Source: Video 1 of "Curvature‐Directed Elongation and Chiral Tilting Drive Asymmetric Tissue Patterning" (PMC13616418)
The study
The authors grow cell layers on transparent silicone (PDMS) substrates bearing half-cylinders, either convex or concave, with a radius of about 150 µm and separated by flat strips about 300 µm wide. They ask how surface curvature and the cells' intrinsic handedness (chirality) affect the way cells orient and move.

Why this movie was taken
It follows living cells on the convex surface over time, to complement still images taken at fixed times. The cells are untreated C2C12 mouse myoblasts on fibronectin-coated PDMS, seeded at about 80,000 cells/cm². Imaging is phase contrast with no fluorescent marker, so grey levels do not report any molecule. There is a single panel, with the strip running vertically. Frames are 12 min apart for 24 h, starting 3 h after seeding; the printed clock gives hours and runs from 3 h to 27 h. Scale bar 100 µm. In the paper, angles are measured from the cylinder's long axis (0°), clockwise positive; ±90° is circumferential.

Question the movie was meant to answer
How are the cells oriented relative to the long axis of the convex surface, and does that orientation change over the 24 h?

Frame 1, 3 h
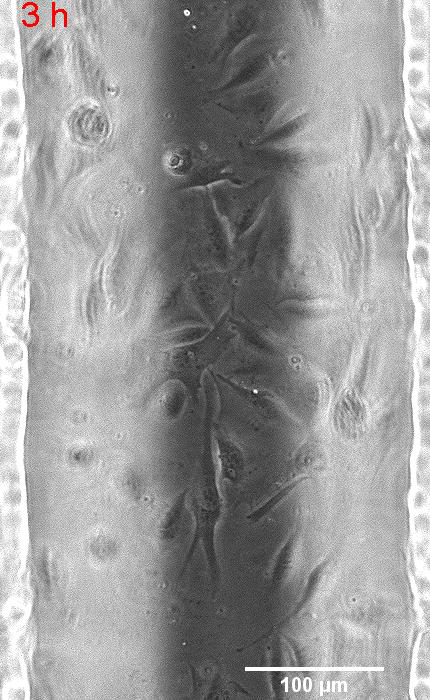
C2C12 myoblasts are muscle precursors that grip fibronectin through integrins, spread, and pull on the substrate with actomyosin stress fibres. They polarise into spindles and crawl mainly along their long axis. As they crowd, neighbours tend to align side by side, as muscle precursors do before fusing into myotubes. A convex cylinder adds a mechanical choice: a cell lying along the axis stays straight, whereas one lying around the circumference must bend its stiff actin bundles and nucleus over a radius of about 150 µm. Intrinsic cytoskeletal handedness could bias the choice, tilting cells to one side of the axis. The experiment asks which orientation the layer adopts and whether it lasts.

At 3 h, adhesion is well under way but collective order is not evident. Many cells on the crest are already spread into spindles or triangles with tapered protrusions, while a few remain round, probably still spreading, or perhaps poorly attached or dividing. Gaps separate many cells, so contact guidance between neighbours is probably still weak. Directions are mixed: one long cell lies nearly along the axis, others lie almost circumferentially, and several to one side of the crest tilt clockwise, too few to establish a handed bias. The flanks curve out of focus, so orientation is less certain there.

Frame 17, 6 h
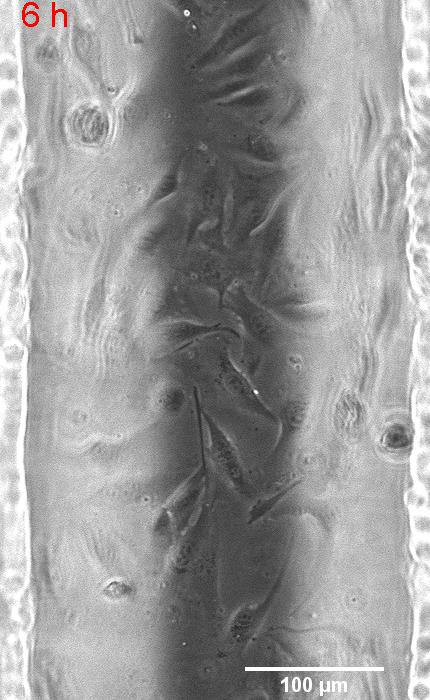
The myoblasts are repolarising and crawling individually, without yet agreeing on a direction. The long axial cell moves its body along the crest, leaving a rear process that narrows to a thin straight tail; actomyosin contraction probably pulls the body forward while rear adhesions release slowly. Its motion shows that the axis is a usable track, though its body now also leans slightly off it.

Beside it, a clockwise-tilted spindle rounds up and divides before 5 h. Its daughters first lie roughly side by side around the circumference, then flatten and elongate by 6 h, again tilted clockwise. They therefore do not keep the division axis; persistent adhesions, local curvature or contact with the neighbouring tail could guide respreading, and one pair cannot show handedness.

Other cells remain mixed: a group farther along the crest tilts steeply clockwise, while two near the migrating cell have lengthened with an anticlockwise tilt. Local alignment is emerging in small groups, not across the layer.

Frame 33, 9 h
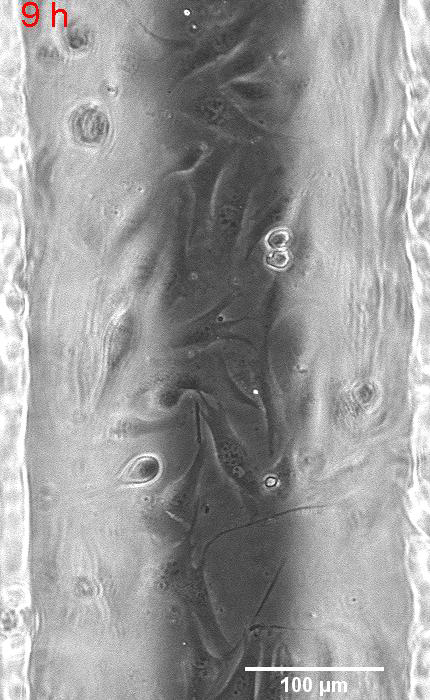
A burst of divisions now adds cells and repeatedly resets their polarity. Several myoblasts on the crest and flanks round up, some keeping thin retraction fibres anchored to the fibronectin; these adhesive remnants can help orient the spindle and guide respreading. One pair beside the crest separates along the axis, and its daughters probably become the long, nearly axial cells seen there by 9 h. Another doublet now lies axially, but a flank cell split around the circumference, so curvature is not imposing one division direction.

Migration is uneven: a myoblast farther down the crest moves away and leaves a straight, clockwise-tilted tail, whereas the axial cell followed earlier barely advances, perhaps held by adhesions or blocked by neighbours. Order is patchy. On the upper-mid crest the cells already share a lean of about 20° clockwise, lower down they lie nearer the axis, and between these patches and at the upper end clockwise, anticlockwise and circumferential cells still mix. One leaning patch shows neighbours agreeing, not yet a handed bias of the layer.

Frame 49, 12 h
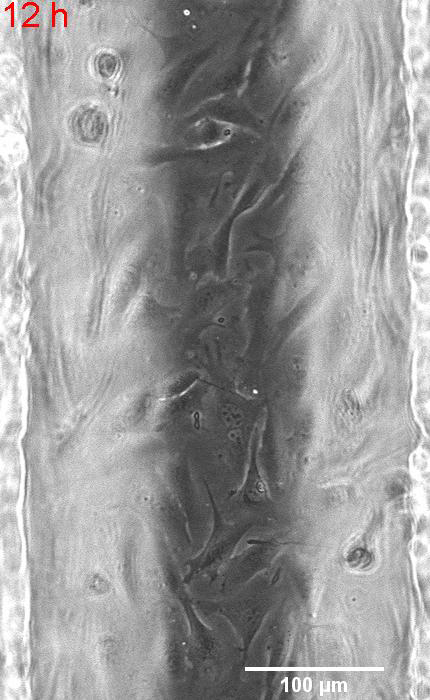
Cell division still repeatedly erases polarity, but the respreading myoblasts increasingly settle into a clockwise tilt, especially on the upper crest and nearby flanks. The axial doublet seen at 9 h flattens within about an hour, and cells in its place tilt clockwise. On the mid-upper crest, a slightly clockwise spindle contracts at 11 h, rounds up with a process still attached, and splits along that line within about 24 min; by 12 h its two daughters lie end to end, elongated along a similar clockwise line. Unlike the first pair, they roughly keep the mother's axis; retained adhesions and aligned neighbours probably guide them.

This is not yet layer-wide order. Another cell rounds up nearby on a steep tether and respreads almost circumferentially. On the lower crest the axial migrator followed since 3 h broadens, contracts after 10.5 h while keeping a tether, and divides at 11 h; its daughters flatten with an anticlockwise tilt, so even the straightest cell does not pass on its direction. As gaps close, contact guidance probably strengthens. The clockwise preference fits a handed bias, but shared local alignment could also produce it.

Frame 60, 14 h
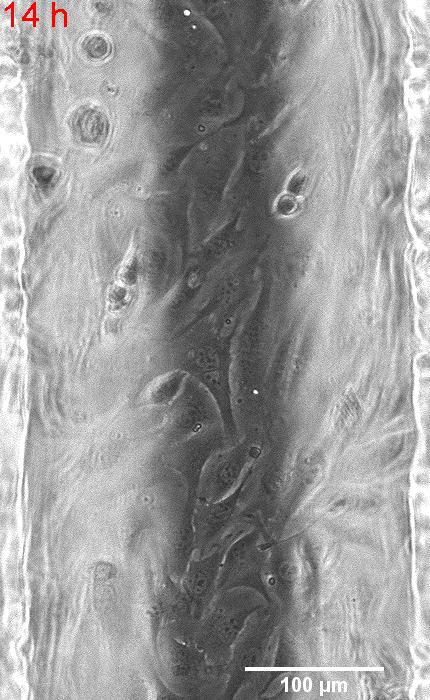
The myoblasts are closing into a near-continuous layer, and a clockwise tilt now recurs along much of the crest and on the flank where long, parallel cells fan from it. On the lower crest, a cell stretched steeply clockwise beside a fine fibre swings closer to the axis within about an hour, while its neighbour changes from a narrow triangle to a broad, clockwise-tilted oval. Crowding and contact guidance are probably turning these cells, since free space to crawl into is now scarce.

Division disturbs this order less than before. On each flank a myoblast contracts and splits into a doublet that also tilts clockwise; one keeps tapered processes along its earlier axis, so lasting adhesions probably orient its spindle. Lower on one flank, a cell that stayed round until after 13 h flattens, and nearly axial cells occupy its place.

Some crest cells remain axial or arched around the circumference. A repeated tilt strengthens the case for handedness, but neighbour alignment could still spread a chance direction.

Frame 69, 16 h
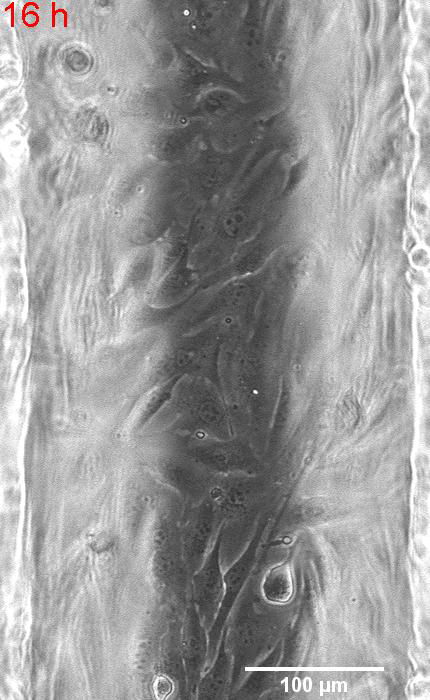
The myoblasts now pack into slender parallel bundles on the lower crest, where broad, ragged cells become tapered spindles lying side by side at a shallow clockwise tilt. A long, narrow process runs among them out onto the flank at nearly the same angle. The change builds over about an hour and then persists, so it looks like collective alignment: each cell probably elongates along its neighbours, and parallel stress fibres reinforce the shape.

The two flank doublets flatten within about half an hour to an hour, and the cells in their places again lie clockwise or near the axis, so respreading largely restores local order. Proliferation continues: an axial spindle beside the lower crest rounds up within minutes, keeping a thin attached process, probably to enter mitosis.

The rest of the crest moves the other way. At mid-crest and toward the upper end the shared direction weakens as cells become broad, polygonal or arched, and one mid-crest cell edge crosses the strip steeply clockwise. These wide cells probably have few straight neighbours to follow. A clockwise lean remains in many places and fits handedness better than pure axial guidance, but one strip cannot exclude a locally spread chance direction.

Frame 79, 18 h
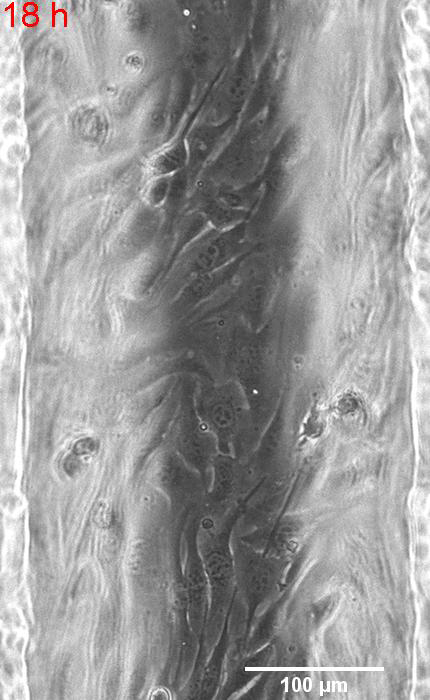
The layer keeps proliferating while its clockwise tilt spreads up the crest. The rounded myoblast beside the lower crest does divide, confirming the suspected mitosis. It becomes a sphere, then splits nearly along the axis within about 12 min. Its daughters stay stacked and flatten over the next hour, and by 18 h slender, clockwise-tilted cells lie in their place. Neighbour contact and surviving adhesions probably guide this respreading.

On the upper crest, broad or arched cells give way from about 17 h to narrow spindles and long processes, nearly all tilted clockwise. At their edge another myoblast rounds up and divides along a slightly clockwise line, and its daughters are already flattening by 18 h. Doublets on both flanks also lean clockwise.

The mid-crest lags: broad polygonal cells persist there, with an arched edge running almost around the circumference. The same tilt in separated regions favours a handed bias, though the regions are connected by continuous cells that could transmit alignment.

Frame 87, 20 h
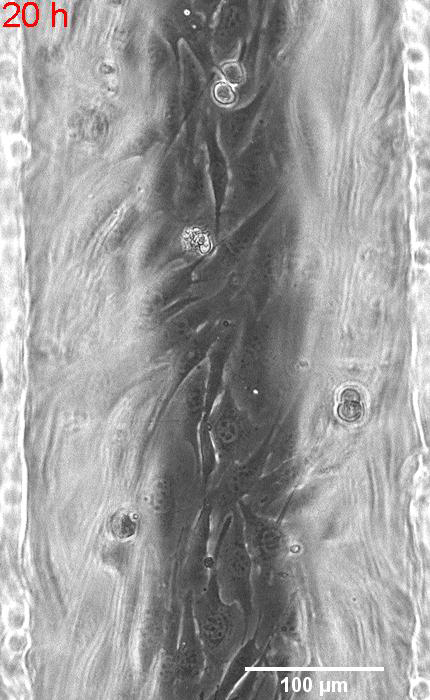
The mid-crest, which had lagged, now joins the aligned layer. Broad polygonal myoblasts give way to narrow spindles near the axis over about an hour, probably because neighbours squeeze and guide them. Just above, cells keep a stronger clockwise tilt, while one contracts into a long, almost axial spindle between them. Alignment thus spreads, but its angle varies.

Turnover continues. Beside the lower crest, an axial spindle rounds up and divides along its original axis within about 36 min, suggesting that retained adhesions orient it. Near the upper end, another cell divides along a clockwise line. Close to the axial spindle, a cell shrinks into a bright, lobed cluster that turns granular within minutes, more like apoptosis than mitosis.

The opposite flank's clockwise doublet stays round for about two hours and pivots toward the axis; these may be loosely attached cells, so I would discount their tilt as evidence of handedness.

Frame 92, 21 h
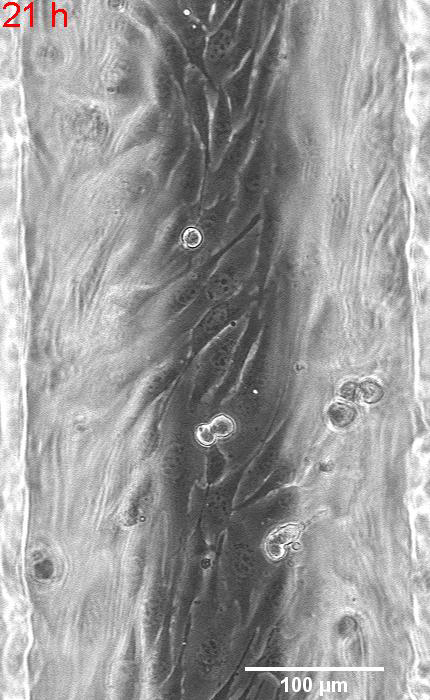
The clockwise tilt strengthens as the layer keeps dividing. Just above mid-crest, cells that lay near the axis or were broader become slender spindles tilted clockwise, and pointed cells on the opposite side of mid-crest lengthen at a steeper clockwise angle. Lower down, cells stay closer to the axis. The upper doublet flattens within about 24 min, and clockwise or near-axial spindles fill its place, so the aligned neighbourhood again seems to guide respreading.

Two spread myoblasts, one at mid-crest and one at the lower crest margin, round up within the same 12 min. About 24 min later the mid-crest cell splits along a clockwise line that lies nearer the circumference than its neighbours, so the layer does not tightly set the spindle. The margin cell instead becomes lobed and stretches along its clockwise tether without a clean cleavage, so it could be dividing or blebbing toward death.

The lobed, granular cell condenses into a small, persistent sphere, supporting death. The flank doublet pivots past the axis toward the circumference and a third round cell appears beside it, which fits loose attachment.

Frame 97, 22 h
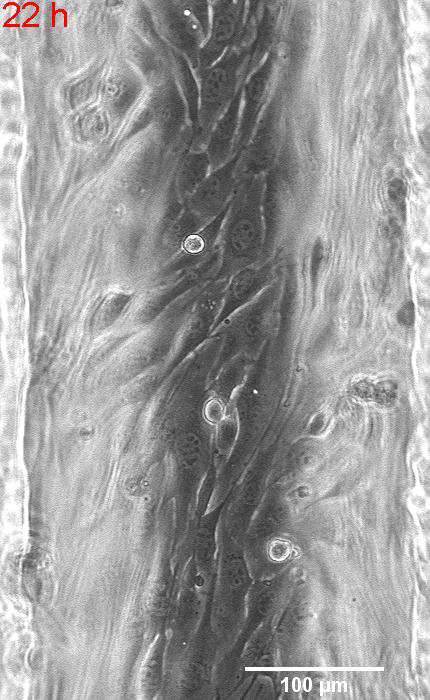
Contact and adhesion are resetting cell direction after mitosis. The mid-crest daughters, just divided at 21 h, do not keep their axis: the pair pivots steadily clockwise past the circumference over about 48 min until it leans anticlockwise. One daughter then flattens within about 12 min into a spindle near the axis, slightly clockwise like its neighbours, while its sister stays round. Cortical contraction and uneven re-adhesion probably turn the pair, so division angle is a poor guide to final orientation.

On one flank, a rounded myoblast divides along the axis, and a slender, nearly axial cell lies there by 22 h. A cell from the round cluster detaches and tapers into a clockwise spindle, so it was not merely loosely attached debris; the remaining doublet turns granular. The lobed cell at the lower margin keeps blebbing and shrinks, from about 19 to 15 µm across, into a single sphere. That fits a dying cell, although a sister that had already flattened along the tether could have been missed.

Around them, the mixed axial-to-clockwise order persists, with steeper clockwise tilt just above mid-crest.

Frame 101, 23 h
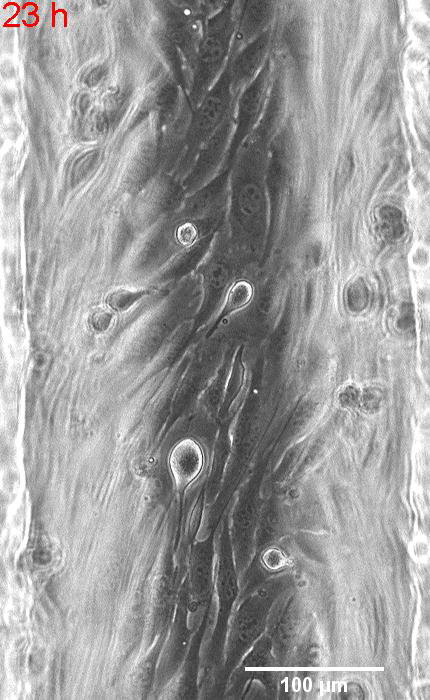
The mitotic cycle of contraction and respreading continues, and the rounding cells stay tethered along the layer's local direction. The mid-crest sister that was still round flattens within about 12 min into a nearly axial spindle beside its twin. The pair therefore returns to its neighbours' alignment despite dividing closer to the circumference, supporting guidance by contact and adhesion after division.

Below them, a broad, spread myoblast contracts within about 24 min into a teardrop with a long axial tail. Just above mid-crest another rounds up within about 12 min, its tail tilted clockwise. Both are probably entering mitosis, with these tails as retained adhesions marking the earlier polarity; neither has divided yet. On the flanks, one cell splits almost axially and another along a clockwise line, where one daughter already extends a clockwise process.

The lower-margin sphere stays single and small with blebs still attached and does not respread, so it is more probably dying or arrested than between two divisions. The axial-to-clockwise order otherwise persists and tightens slightly.

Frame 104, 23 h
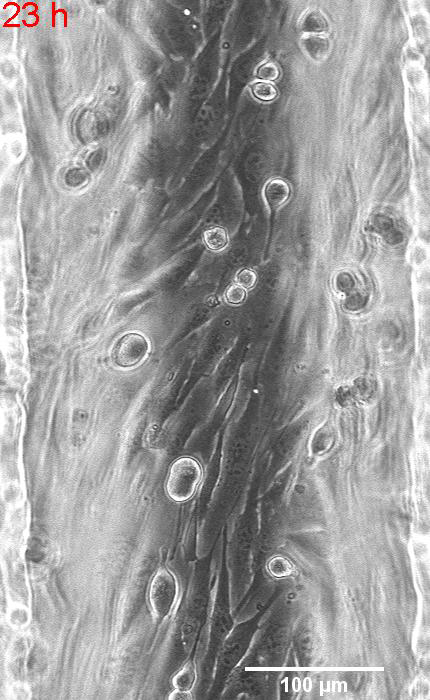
The myoblasts enter a cluster of mitoses, and most divide close to the layer's existing axial-to-clockwise direction. Both suspected mitoses are borne out. The cell just above mid-crest draws in its tail, constricts within about 24 min and separates along a clockwise line much like that tail. The larger one below loses its axial tail more slowly and is only now furrowing, nearly along the axis.

On the upper crest, a slender clockwise spindle rounds up within 12 min and splits almost axially by the next frame, while its neighbour contracts into a teardrop with a long, nearly axial tail. Doublets on the flanks are also axial or clockwise, although one then leans slightly anticlockwise. Retained adhesions probably help orient these spindles through the cortex.

The cluster may include descendants of the 9 h burst, but lineages are not tracked. Spread cells between them keep their tilt, so local order survives this turnover. The lower-margin sphere remains undivided.

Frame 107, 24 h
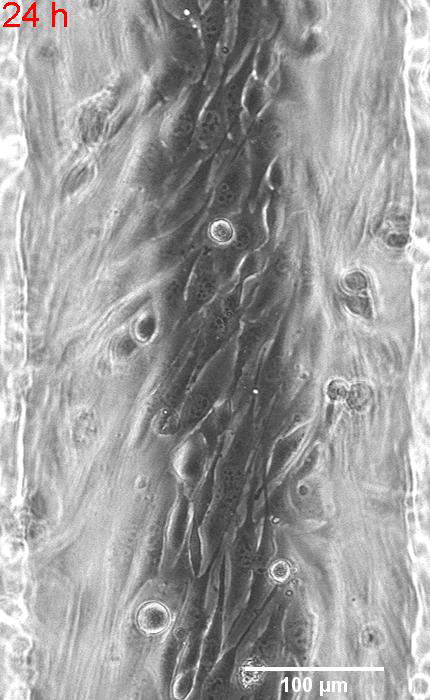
The cluster of mitoses ends in coordinated respreading, and the daughters rejoin the local axial-to-clockwise order instead of randomising it. The large furrowing myoblast below mid-crest separates almost axially within 12 min. Its lower daughter tapers into a near-axial spindle by 24 h, while its sister lags, still thick and only partly spread. The upper-crest teardrop also divides along its former tail, and both daughters lengthen within about 24 min. The doublet above mid-crest sends out a process along the clockwise line before flattening, which suggests that re-adhesion and neighbour contact guide its elongation.

On one flank, a tapered cell divides clockwise and gives slender clockwise spindles. On the other, a pair separates at a steeper clockwise tilt, but one daughter then elongates closer to the axis, so respreading can correct the division angle.

Not every rounded cell completes this cycle. The lower axial spindle becomes a sphere but has not divided, and a cell near the lower end rounds up, then turns lobed and granular within minutes, probably dying.

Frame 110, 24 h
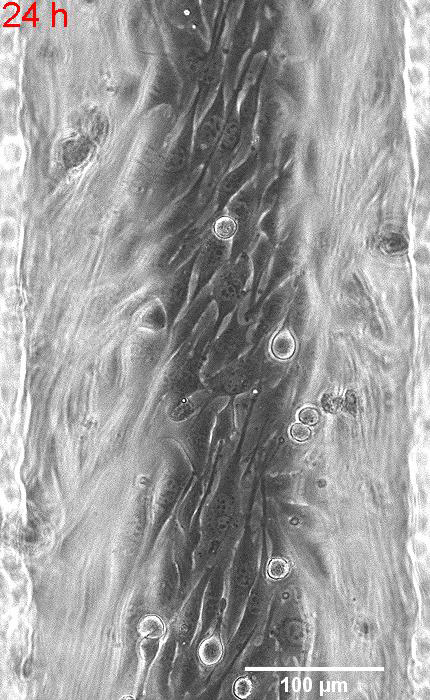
The myoblasts keep passing through mitosis without losing the layer's direction. The lower-crest sphere left unresolved becomes two-lobed and may be dividing almost axially: a tapered body draws out below it along the axis while the upper part stays round and is smaller than the sphere was, about 15 against 20 µm across. That loss of size fits a split, but no clean furrow is seen. Beside the lower mid-crest, a clockwise-tilted spread cell rounds up within 12 min, furrows by the next frame and separates along a clockwise line close to its former axis, again consistent with spindle guidance by retained adhesions.

Two more cells are rounding, probably for mitosis: one beside mid-crest first becomes a teardrop with a clockwise tail, then pulls most of it in, and another on the lower crest keeps a near-axial point.

The lagging sister of the large pair flattens into the layer, as do both flank doublets, though one leaves less certain orientation out of focus. At mid-crest a clockwise spindle broadens, perhaps into room freed by its rounding neighbour, so order loosens locally. The lobed cell condenses into a sphere, consistent with death.

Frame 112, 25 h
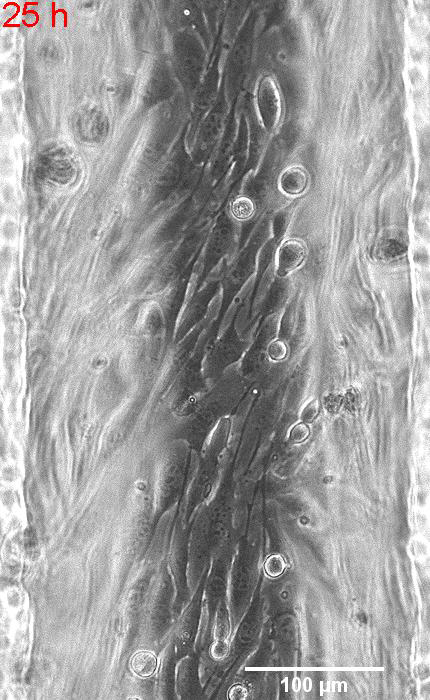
The myoblasts complete one round of mitoses as another begins, again mostly along the layer's axial-to-clockwise direction. The teardrop beside mid-crest separates within 12 min along a slightly clockwise line near that of its former tail. The cell on the lower crest divides almost axially in the same interval, and its upper daughter then draws out along the axis while its sister stays round. The clockwise doublet just below mid-crest tapers along its division line, so neighbours and retained adhesions probably still guide respreading.

Three spread cells along the upper crest margin now contract, one as a clockwise oval that becomes a sphere 12 min later. Another becomes a thick ellipse tipped slightly anticlockwise but still trails a clockwise process, so a rounding body can depart from the tether's direction. None has divided yet.

Near the lower end, the tapered body below the round one shortens, darkens and is lost from view, while the sphere slides toward it and hardly changes size. A daughter flattening into the layer would look like this, but so would a single cell withdrawing a thick tail, so that division stays open. Spread cells keep their tilt.

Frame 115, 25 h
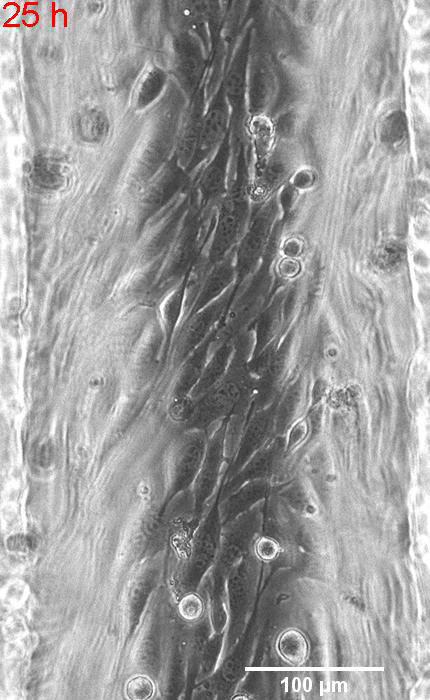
Three cells that contracted along the upper crest margin now part ways. The spherical one divides within 12 min along a clockwise line, and 24 min later its lower daughter has flattened into a clockwise taper while its sister stays round. The rounded cell below it divides in the same 12 min, almost axially. The ellipse that was tipped anticlockwise rounds up on its clockwise tether and, by about 24 min later, turns lobed, with fragments strung toward the granular sphere already lying beside it, the long-lived remains of an earlier dead cell. That could be apoptosis or strong blebbing in a difficult mitosis. On the lower crest another cell turns lobed and granular without visibly rounding first, probably by apoptosis.

Earlier daughters keep rejoining the layer: the lower-crest pair flattens near the axis, and the clockwise doublet below mid-crest becomes tapered spindles, again consistent with contact guidance. New cells round up on the lower crest and flanks. Spread neighbours keep their axial-to-clockwise tilt despite this turnover.

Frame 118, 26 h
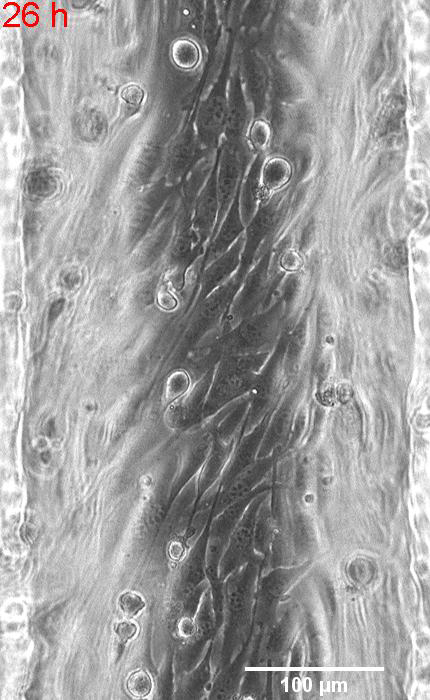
The myoblasts carry another group of mitoses through to respreading, mostly along the layer's axis or slightly clockwise of it. A spindle beside the upper mid-crest rounds up on a tail within 12 min, then splits along a clockwise line. A lower-crest sphere splits nearly axially, and a lower flank cell contracts over about 24 min and divides close to the axis. One large lower-crest sphere instead divides anticlockwise, so spindle guidance remains loose.

Daughters often respread out of step: in the lower-crest axial pair and an earlier upper-margin doublet, the upper sister flattens first while the lower stays round. Uneven re-adhesion probably sets this delay, and the early daughter on the lower crest draws out slightly clockwise.

The upper lobed cell becomes compact and smoother, which argues against death; the lower granular one condenses, consistent with death. The lower-margin sphere that has stayed round since 21 h vanishes within 12 min without a visible split, through detachment, lysis or late respreading. New cells round up on the upper and mid-crest, one of them against the old granular remains, while spread neighbours keep their axial-to-clockwise order.

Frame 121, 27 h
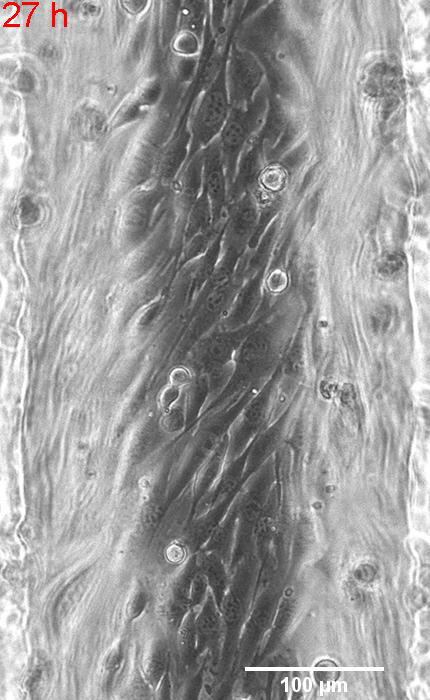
The myoblasts end the recording much as they have kept order for hours: mitosis removes polarity briefly, and respreading restores a near-axial to clockwise direction. The upper-crest sphere divides almost axially within 12 min, and its lower daughter has flattened by 27 h while its sister stays round. The mid-crest teardrop splits slightly clockwise, and its daughters are still rounded. Earlier daughters finish respreading: the upper mid-crest cell draws out into a clockwise spindle, flank cells taper clockwise, and the lagging lower-crest sister flattens, probably guided by re-adhesion and neighbours. The upper-margin cell that had turned lobed loses its rounded form and appears to respread, so its blebbing was probably not death. Two rounded bodies remain at that margin: a large cell beside the granular remains has not divided, and the one below it is the sister left round since the division at 25.4 h.

Over 24 h, scattered directions have become a dense layer of spindles leaning about 22° clockwise on average, nearly 30° around mid-crest and about 15° toward the ends. The cells thus settle obliquely rather than strictly along the straight path. Persistence through repeated divisions fits a handed bias combined with curvature and contact guidance, but one strip cannot separate that from a chance tilt spread by neighbours.

